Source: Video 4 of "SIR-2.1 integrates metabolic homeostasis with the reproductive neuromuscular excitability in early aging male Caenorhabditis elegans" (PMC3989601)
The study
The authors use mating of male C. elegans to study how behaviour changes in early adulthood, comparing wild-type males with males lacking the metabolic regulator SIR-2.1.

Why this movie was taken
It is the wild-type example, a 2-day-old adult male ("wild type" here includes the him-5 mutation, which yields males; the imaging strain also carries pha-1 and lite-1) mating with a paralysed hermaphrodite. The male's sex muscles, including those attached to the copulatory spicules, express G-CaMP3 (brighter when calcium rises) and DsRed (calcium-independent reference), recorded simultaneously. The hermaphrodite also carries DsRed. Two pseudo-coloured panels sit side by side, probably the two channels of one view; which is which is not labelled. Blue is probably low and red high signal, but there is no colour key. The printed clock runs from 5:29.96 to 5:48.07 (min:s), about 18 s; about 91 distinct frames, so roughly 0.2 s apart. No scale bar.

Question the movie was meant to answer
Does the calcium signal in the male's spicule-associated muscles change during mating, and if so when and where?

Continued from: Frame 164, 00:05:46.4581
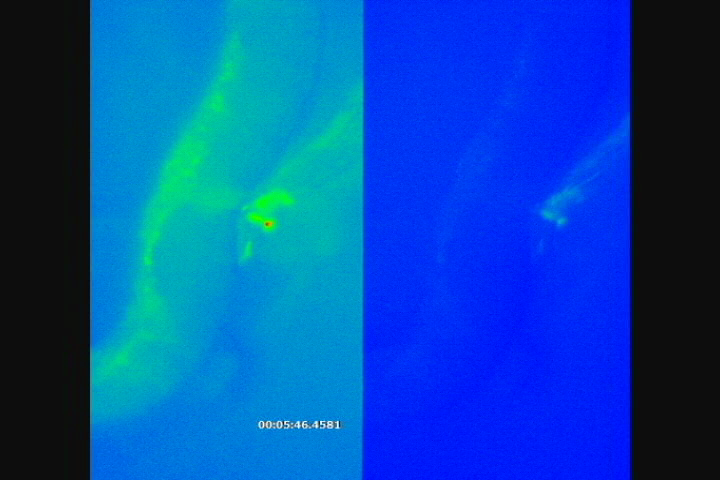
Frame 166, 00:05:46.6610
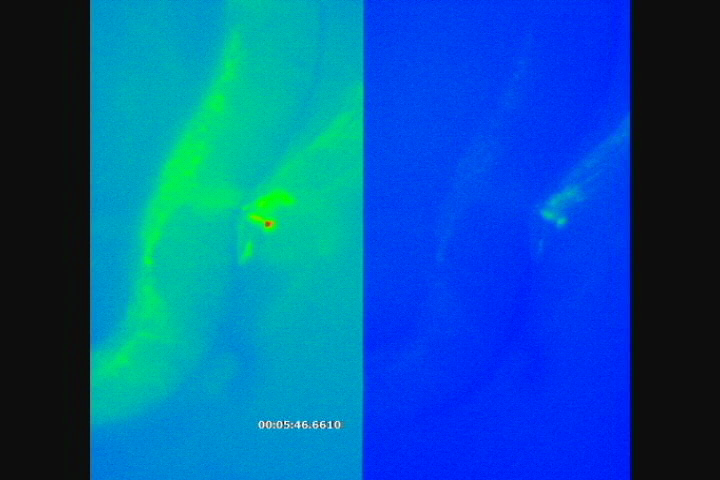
The sex muscles near the cloaca show no clear change in activity over this 0.2 s step. The arched band and tail-end spot brighten in the putative G-CaMP3 panel, but the short rod, the hermaphrodite's tissue and the empty background rise with them, and her tissue also lifts slightly in the putative DsRed panel. A rise this general points to illumination or camera flicker, as at 5:44.6, rather than calcium entering the male's muscles, although a small calcium rise could be hidden beneath it.

The diffuse patch between the band's tip and her internal tissue also brightens, but no more than its surroundings, so this step by itself adds no evidence of further filling. The band, spot and rod keep their shape and spacing, with no twitch or spicule stroke. The male probably still holds a sustained contraction, with the material that has probably entered her unchanged over this step.

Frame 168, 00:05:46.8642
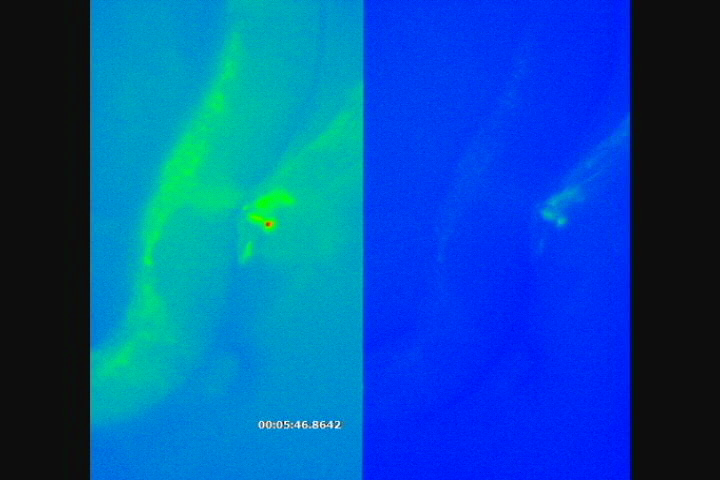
The sex muscles near the cloaca show no clear change in activity over this 0.2 s step. The arched band and tail-end spot dim slightly in the putative G-CaMP3 panel, but so do the hermaphrodite's tissue and the empty background. This undoes the shared rise of the previous note and supports reading it as illumination or camera flicker: no extra signal lingers in the male's muscles, as it probably would after a sizeable calcium pulse.

The diffuse patch between the band's tip and the hermaphrodite's internal tissue dims along with its surroundings and keeps its extent, and relative to them it is about as strong as before the flicker. The fast filling has therefore slowed. The band, spot and short rod also hold their positions, with no twitch or spicule stroke. The male probably still maintains a sustained contraction at the vulva; transfer of ejaculate is probable but individual sperm are not seen.

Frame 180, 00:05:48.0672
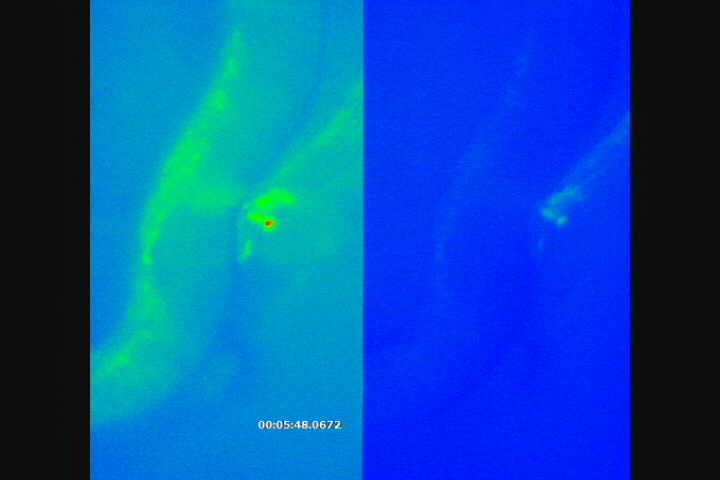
The sex muscles near the cloaca end the movie still active, with no calcium burst or relaxation over this last 1.2 s. The arched band holds its putative G-CaMP3 signal and the tail-end spot stays intense. The spot softens slightly in the putative DsRed panel and the short rod fades in both, so a small tilt or focus drift is more likely than a calcium change. No twitch or spicule stroke is visible, and the patch inside the hermaphrodite persists, strengthening and widening only slightly.

Across the movie, the clearest calcium change is therefore the abrupt rise near the cloaca around 5:31, after which the G-CaMP3-to-DsRed ratio stays about twice its starting value while the forward strip's ratio does not change. That sequence fits strong activation of the spicule-associated muscles followed by a held contraction, probably under continuing cholinergic drive. The inward-spreading signal that began about 13 s later is probably ejaculate entering her uterus. Insertion is inferred from these events, since no spicule was seen to enter.

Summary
A male *C. elegans* mates by pressing his tail against the hermaphrodite and moving two spicules with muscles around the cloaca. In earlier work, sensory and SPC neurons drive these muscles largely through acetylcholine; calcium entry then triggers brief prodding or a sustained contraction that holds the spicules in.

At 5:29.96 the muscles show low-to-moderate signal. The tail then slides backward and toward the hermaphrodite, and as it stops the cloacal muscles brighten abruptly, mostly between 5:30.8 and 5:31.2, and reorganise into a compact band, as expected if they shorten. Focus is lost around 5:31.5–5:32.4. The band's raw signal falls until about 5:34.8, but most of that fall is shared by putative DsRed. The ratio of the two stays about twice its starting value to the end, while the forward strip's ratio does not change.

Male and hermaphrodite move together around 5:35–5:37 and again briefly at 5:43.5, which suggests he grips or is anchored in her. From about 5:44.1 a signal spreads from the contact site into the hermaphrodite, reaches tissue beside her gut by about 5:45.5, and then broadens. Insertion near 5:31, a held contraction and ejaculate entering the uterus about 13 s later is the likeliest sequence, although no spicule or individual sperm was seen.

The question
The movie largely answers it. The calcium signal very probably rises within about half a second near 5:31, in muscle near the cloaca and not in the strip further forward, and it stays raised for the remaining 17 s. The frames at 5:38.21, 5:42.24, 5:44.85 and 5:48.07 show the plateau, with no second burst. The putative DsRed signal changes far less during the rise, so movement or focus alone is an unlikely cause. Channel identity is inferred, though a related figure from this laboratory pairs G-CaMP and mDsRed images in the same order (PMC4103683). The hermaphrodite's strong signal in the putative G-CaMP3 panel is probably gut autofluorescence. Ratios come from pseudo-coloured images, so their sizes are approximate. Individual muscles cannot be resolved, and this single wild-type male cannot show the effect of losing SIR-2.1.

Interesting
1. The cloacal muscles keep a raised G-CaMP3-to-DsRed ratio for about 17 s with little movement. They may hold contraction by sustained calcium rather than by a brief surge alone. I am fairly sure of the plateau, less of its cause, because slow indicator kinetics could blend fast pulses. Faster imaging and acute silencing of the SPC neurons would test this.

2. No clear second calcium rise precedes the signal inside the hermaphrodite, although related recordings report one in the gubernaculum and anal depressor muscles about 11 s after insertion (PMC4103683). The brightest point of the tail-end spot moves from its near end at 5:38.21 to its far end by 5:42.24, but the near end's loss is matched in putative DsRed, so tilt is the simpler explanation. A small rise in one muscle could be hidden. My confidence is low; single-muscle promoters and volumetric imaging would help.

3. The patch in the hermaphrodite, faint at 5:44.46 and strong at 5:48.07, spreads inward from the male over about a second. Sperm are autofluorescent and reach the uterus about 15–20 s after insertion in related recordings (PMC4103683), so ejaculate is the best reading; seminal fluid could arrive first. Tissue coming into focus is less likely because the signal advances in order from the contact site. Males with dye-labelled sperm, imaged alongside transmitted light to see the spicules, would settle this.

